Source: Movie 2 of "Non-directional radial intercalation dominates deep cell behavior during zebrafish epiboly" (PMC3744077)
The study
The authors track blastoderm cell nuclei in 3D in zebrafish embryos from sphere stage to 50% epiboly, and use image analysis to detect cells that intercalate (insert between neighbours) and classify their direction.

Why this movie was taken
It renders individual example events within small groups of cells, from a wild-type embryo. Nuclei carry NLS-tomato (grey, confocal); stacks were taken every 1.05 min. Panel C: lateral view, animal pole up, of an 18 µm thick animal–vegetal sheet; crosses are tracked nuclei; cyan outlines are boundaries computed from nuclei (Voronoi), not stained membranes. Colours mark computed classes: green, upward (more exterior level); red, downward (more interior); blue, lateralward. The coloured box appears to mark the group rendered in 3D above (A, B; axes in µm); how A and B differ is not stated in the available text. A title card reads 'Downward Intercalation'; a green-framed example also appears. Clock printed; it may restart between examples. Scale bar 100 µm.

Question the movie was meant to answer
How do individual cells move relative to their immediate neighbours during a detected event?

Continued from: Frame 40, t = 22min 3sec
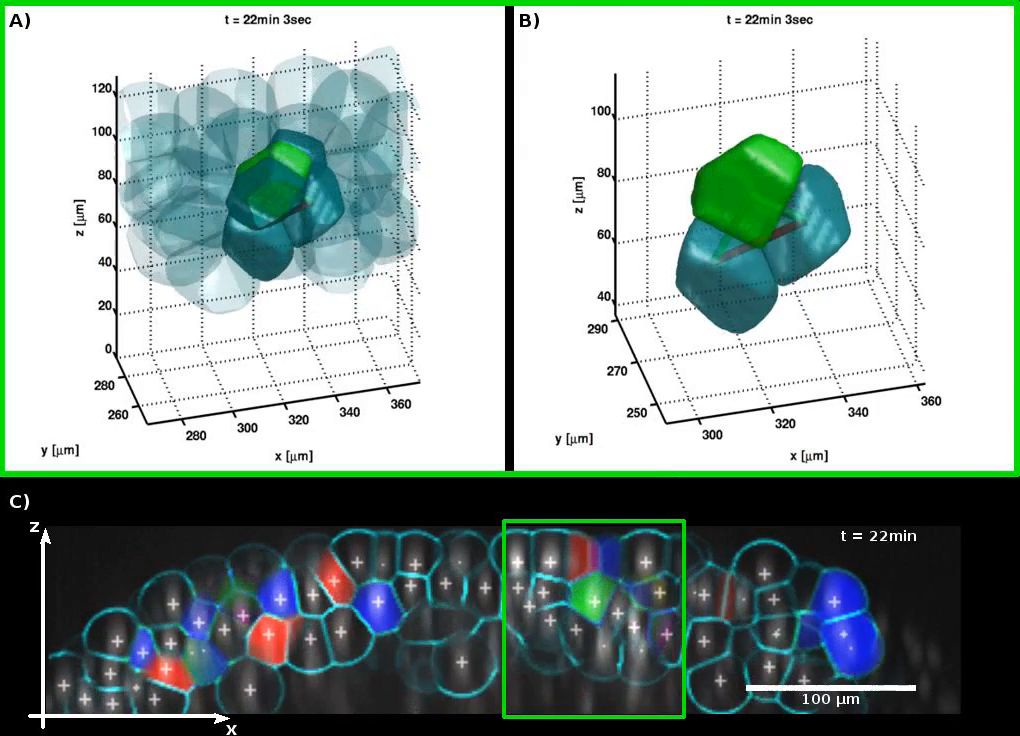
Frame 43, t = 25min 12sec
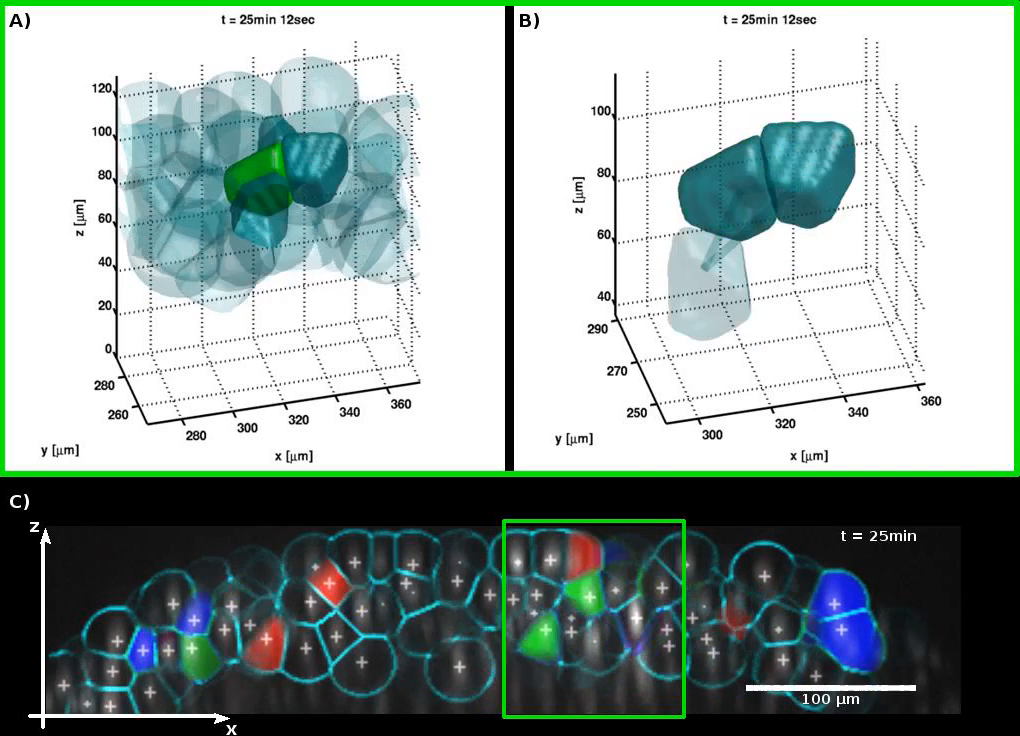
The outward exchange ends with its two former neighbours separated across the mover. The mover's nucleus stays at about the same depth, while the right-hand neighbour rises steadily by roughly 14 µm to lie level with it or slightly higher. The left-hand neighbour stays below. The pair's nuclei move from about 26 to 36 µm apart, so the brief approach beneath the mover is not sustained. The link between them keeps its separated class until 24 min; at 25 min it is still drawn, but all three links have lost their class. The mover's position "mostly exterior" to both was also temporary.

The left-hand neighbour leaves the shaded contact set at 25 min, so even a newly gained contact may not last. The mover loses its upward class in the close group, yet keeps it in the sheet and the fuller group. Together with the unclassed links, that change probably marks the end of the displayed event.

Deep cells probably keep remodelling adhesions after insertion. A deeper cell in the group is newly classed as upward at 25 min, while the exterior one stays downward, so inward and outward exchange continue side by side.

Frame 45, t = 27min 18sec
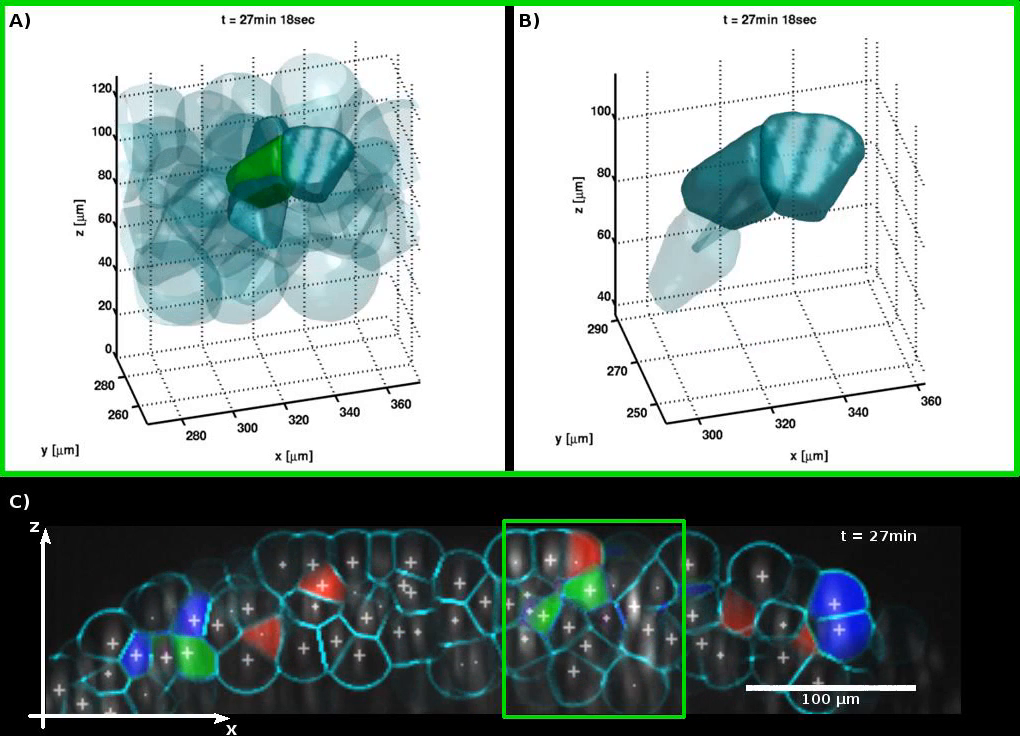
The exchanged trio keeps its new order: over two minutes the mover stays between its former outer neighbours, whose nuclei remain about 36 µm apart. The left-hand one stays outside the shaded contact set. The links among the three are drawn but unclassed, so they no longer report contact. The right-hand neighbour settles a few micrometres more exterior, so it now lies outside the mover, and the trio forms an oblique row. The separation therefore looks durable, although the cells' depths are still adjusting.

The left-hand neighbour's computed body shortens from its inner side as rounded cells appear beneath the group. Those deeper cells may have moved up into the sampled volume or simply been newly detected. Either would shrink a boundary computed from nuclei, so this is not evidence of contraction.

Just interior to the mover, the second upward-classed cell rises steadily by about 8 µm, while the exterior cell stays classed as downward. On the far flank, a deep cell beside the lateral pair is newly classed as downward. Opposing exchanges thus continue together, probably through local contact remodelling, which nuclear tracks cannot show directly.

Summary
The early zebrafish blastoderm behaves as a cohesive but fluid tissue, in which deep cells change depth by trading neighbours. In the first example (0–10 min), a more exterior cell sinks between two deeper cells. Both join its contact set by about 3 min, and the link between those two changes class at about 5 min, as their nuclei move apart. The mover's nucleus descends about 18 µm in ten minutes, passing below one neighbour's depth, while both neighbours shift too; it settles about 5 µm further by 12 min. In the second (about 11.5–27 min), a deeper cell inserts outward. Two outer neighbours join its contact set by 15–16 min, it is classed upward at about 17 min, and it rises fastest between 17 and 19 min. The outer pair's link changes class at about 20 min, and their nuclei end about 36 µm apart, on either side of the mover. Meanwhile, other cells are classed as moving inward, outward and sideways. Adhesion turnover, with E-cadherin implicated by other work, probably permits these swaps, but it is not seen here.

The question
The movie answers this partly. A cell inserts between two neighbours that were in contact with each other; it gains both as neighbours while they lose one another, and all three nuclei shift, often reciprocally. Inward insertion shows this at 4 min 12 s, with the pair's link reclassed by 5 min 15 s. Outward insertion shows it at 17 min 51 s, with reclassing at about 20 min and a clear separation at 25–27 min. Geometry and sequence are therefore clear for two selected examples. True contacts are not, because boundaries are computed from nuclei. The links are drawn whether or not cells touch, so only their class is informative, and its meaning is inferred. Two examples cannot show what is typical, or whether cells pull themselves in or are pushed.

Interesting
First, opposing exchanges occur side by side: at 27 min a downward-classed cell lies just exterior to the upward mover. Inward yielding may make room for outward entry. I am confident of the proximity but unsure of coupling. Testing whether such pairs exceed chance across whole embryos, then ablating one partner, would address it.

Second, the inner pair is reclassed about two minutes after the mover contacts both cells, whereas the outer pair takes at least four. Outer contacts may be more adhesive or more compressed. One outer neighbour first appears abruptly in the rendering, and there is one example each, so confidence is low. Membrane and E-cadherin imaging of many events, with mosaic E-cadherin reduction, would test this.

Third, two stacked cells on the far flank remain classed lateral from 12 to 27 min while shifting by less than about 10 µm. They may be stable after exchange, or the label may simply persist. I am fairly sure of their persistence but not its cause. Checking label duration against tracked membrane contacts would distinguish these.

